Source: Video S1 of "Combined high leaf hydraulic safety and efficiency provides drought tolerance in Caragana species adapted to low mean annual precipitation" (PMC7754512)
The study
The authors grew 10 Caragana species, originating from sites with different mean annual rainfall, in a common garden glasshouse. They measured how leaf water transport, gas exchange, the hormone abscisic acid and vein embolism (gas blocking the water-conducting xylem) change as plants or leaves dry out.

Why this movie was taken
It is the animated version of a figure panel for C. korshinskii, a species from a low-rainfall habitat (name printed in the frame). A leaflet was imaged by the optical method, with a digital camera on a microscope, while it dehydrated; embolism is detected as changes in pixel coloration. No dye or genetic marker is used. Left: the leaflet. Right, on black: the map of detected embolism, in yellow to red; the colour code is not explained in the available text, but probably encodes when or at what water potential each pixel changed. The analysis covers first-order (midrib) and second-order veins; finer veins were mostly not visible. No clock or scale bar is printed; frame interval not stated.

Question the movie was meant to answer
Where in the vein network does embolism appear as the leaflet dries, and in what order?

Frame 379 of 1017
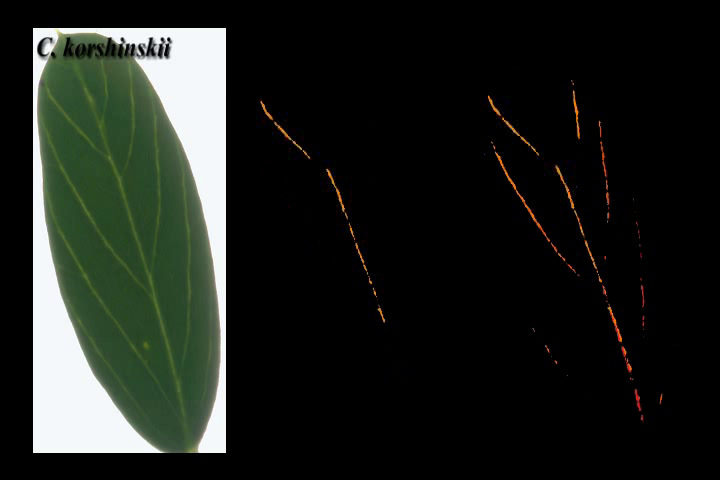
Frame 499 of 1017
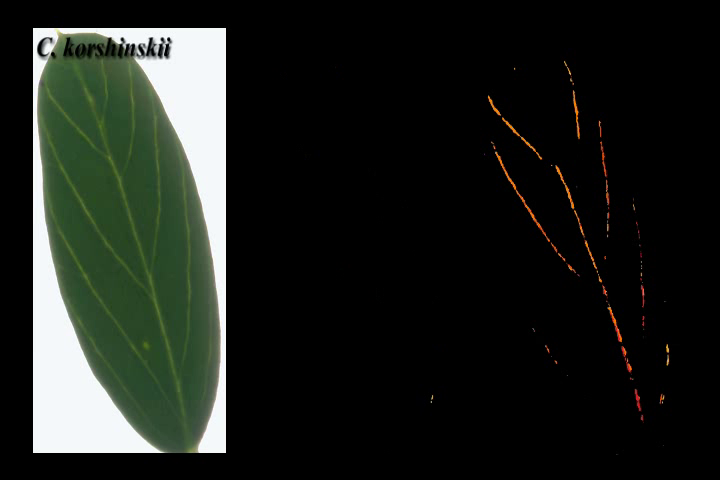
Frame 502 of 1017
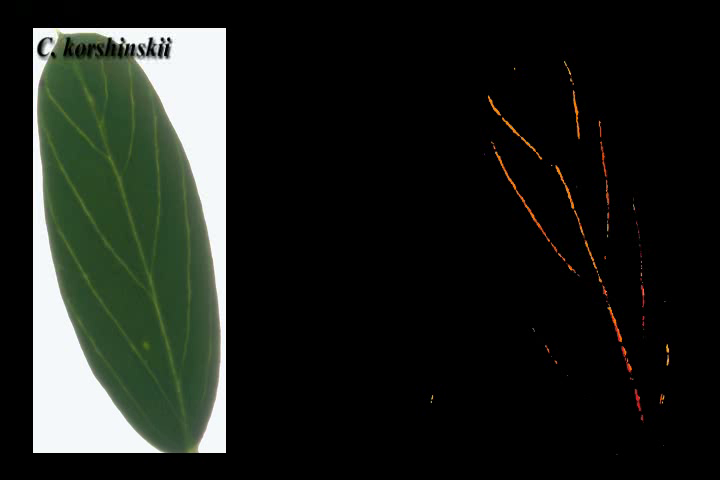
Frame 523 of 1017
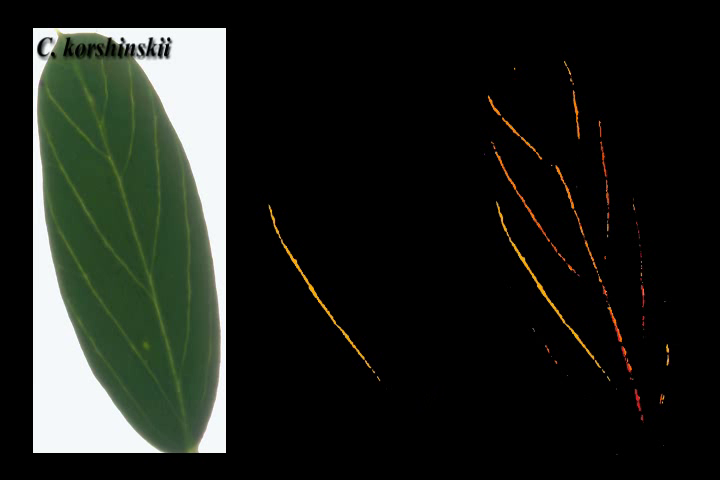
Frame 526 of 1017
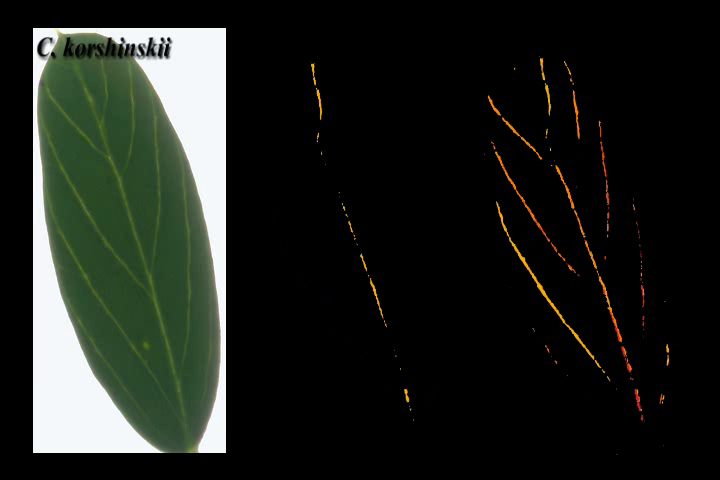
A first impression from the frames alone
One major vein resists long after its neighbours, then fails almost whole in one event. Frames show no detected embolism in this vein while veins on its basal and tip sides, and the adjoining midrib, were already marked. By frame 521 one event marks a nearly unbroken line from near the margin toward the midrib, about a fifth of the final mapped total by the notes' estimate. Late but complete failure differs from neighbours that failed in pieces. Inference: its conduits share a high threshold and are well connected to each other but isolated from gas-filled midrib vessels, so entry of one gas seed empties the set. It could act as a reserve supply route. A delayed seed at steady tension is an alternative to a high threshold.

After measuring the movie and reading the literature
One late leaf vein embolises in one step
In one drying Caragana leaflet, one large side vein (1 of 8 that could be scored) showed no detected gas while its upper neighbour and the midrib already did, then almost its whole mapped length filled in one step that the paper's own curve and colour map already contain.

The tests that the mechanism needs, replicate leaflets, side-vein anatomy, raw images and flow, cannot be run from this material; what follows rests on one vein in one leaflet, in a processed map.

As the leaflet dried, gas appeared first in the lower midrib and a right-hand vein (frame 81), then in other side veins. One long lower-left vein stayed blank: no pixel in 260 of 260 stored frames before 521, at any threshold. Then one event gave 96% of its final pixels along its full mapped span, 20.7% of the whole map. That part of the finding is right.

The contrast around it is too strong. Of 8 scored side veins, 3 filled at least 95% in one event and 6 at least 79%. The next-up neighbour did fail in two main steps, but the basal neighbour is only 29 scattered pixels, and more veins failed after 521. In C. sinica, 1 of 15 separate side-vein pieces filled at least 90% in one event, and neither of the two late ones did. Late whole-vein failure therefore did not repeat.

Frames line up with the steps of Fig. 6a (r = -0.999), placing the event near -5.14 MPa, against about -4.37 and -4.71 for the neighbour. Tension was rising, which argues against delay at steady tension. A shared high threshold and chance entry of the first gas cannot be separated; an interior vein is later than both neighbours one time in three. Isolation gains nothing from the absence of midrib pixels at 521, since 5 of 10 large events lack them, and a new midrib event follows at 525. The closeness of 521 and 525 is within chance. A reserve role is unlikely: this species has lost half its leaf conductance near -2.6 MPa, long before this vein failed.

The paper plots the event as the steepest step of Fig. 6a and a uniform line in Fig. 6g, without discussing it in the passages read; Figs S7, S8 and 7 give only species-level values. In Eucalyptus, loss of small-vein segments in single events is published and read as connected vessels filling together, while major veins take several events. What is left as new is a single late major vein.

Verdict: a well-measured event in the map, ordinary in kind, already plotted, cause untested. Next step: score the authors' other two leaflets of this species vein by vein, with sections at the vein-midrib junction.

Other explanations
(a) Higher intrinsic threshold shared by this vein's vessels. For: about 0.4-0.8 MPa later than the next-up vein. Against: one vein in one leaflet; xylem was sectioned only at the midrib base. Needed test (vein anatomy, replicate leaflets) cannot be run. About 15%.
(b) Isolation from gas-filled midrib vessels. For: 0 midrib pixels in the 521 event. Against: 5 of 10 large events have 0 midrib pixels (181, 185, 351, 521, 583), so this is not special; and the next distinct map (525) is a midrib-plus-apex event (236 of 392 px in the midrib), so the midrib was not yet fully gas-filled. About 8%.
(c) Reserve supply route. Against: C. korshinskii loses half its leaf conductance near -2.6 MPa (Fig. S8) and low-rainfall species close stomata earlier still (Fig. 7), far before -5.1 MPa, so little flow remained to be rescued. Flow itself not measured. About 2%.
(d) Missed earlier partial embolism, or manual clean-up of the map. For: basal vein and junctions barely detected; raw frames unavailable. Against: 0 faint pixels in 260 of 260 earlier frames, though a cleaned map would look the same. About 10%.
(e) Frame shift or lighting: 566 of 578 event pixels lie in one vein. Below 1%.
Coupling of 521 and 525: chance gives at least one such close pair with P = 0.49 and two or more, as seen, with P = 0.12; not claimed.

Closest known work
Nearest: PMC10022613 (opened by passages; Eucalyptus viminalis, optical): midrib segments cavitate 9.4 and major veins 4.53 times per segment on average, high-order veins once, read as all radially neighbouring vessels filling together. Same: a vein segment lost in a single event, and the connectivity reading. Left as new: one major second-order vein in Caragana doing so late; n = 1.
PMC7754512 (source, opened): same event plotted and colour-mapped, not discussed.
PMC12282127 (opened by passages): embolism is likelier beside embolised veins and tends to run thick to thin; a late vein beside an embolised one is compatible with such an average.
PMC11659941 (opened by passages): single events span rachis or petiole and leaflet veins.
PMC13501410 (opened by passages): usual order midrib, secondary, smaller.
Brodribb et al. 2016 was not reached.

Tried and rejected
Three map-to-photo registrations failed (partial overlap; a check: optimiser collapsed). The fourth, with separate x and y scales, matches the left veins and midrib roughly, but the right and apical veins sit off their lines (contrast -2.33 to -0.24 there), so it identifies veins only; no gap or width is measured. My earlier point that the 521 event's lack of midrib pixels favours isolation was withdrawn: half of the large events lack them. Coupling of 521 and 525 not claimed. Upper C. sinica veins merged in segmentation and were not scored. A check ran out of memory.

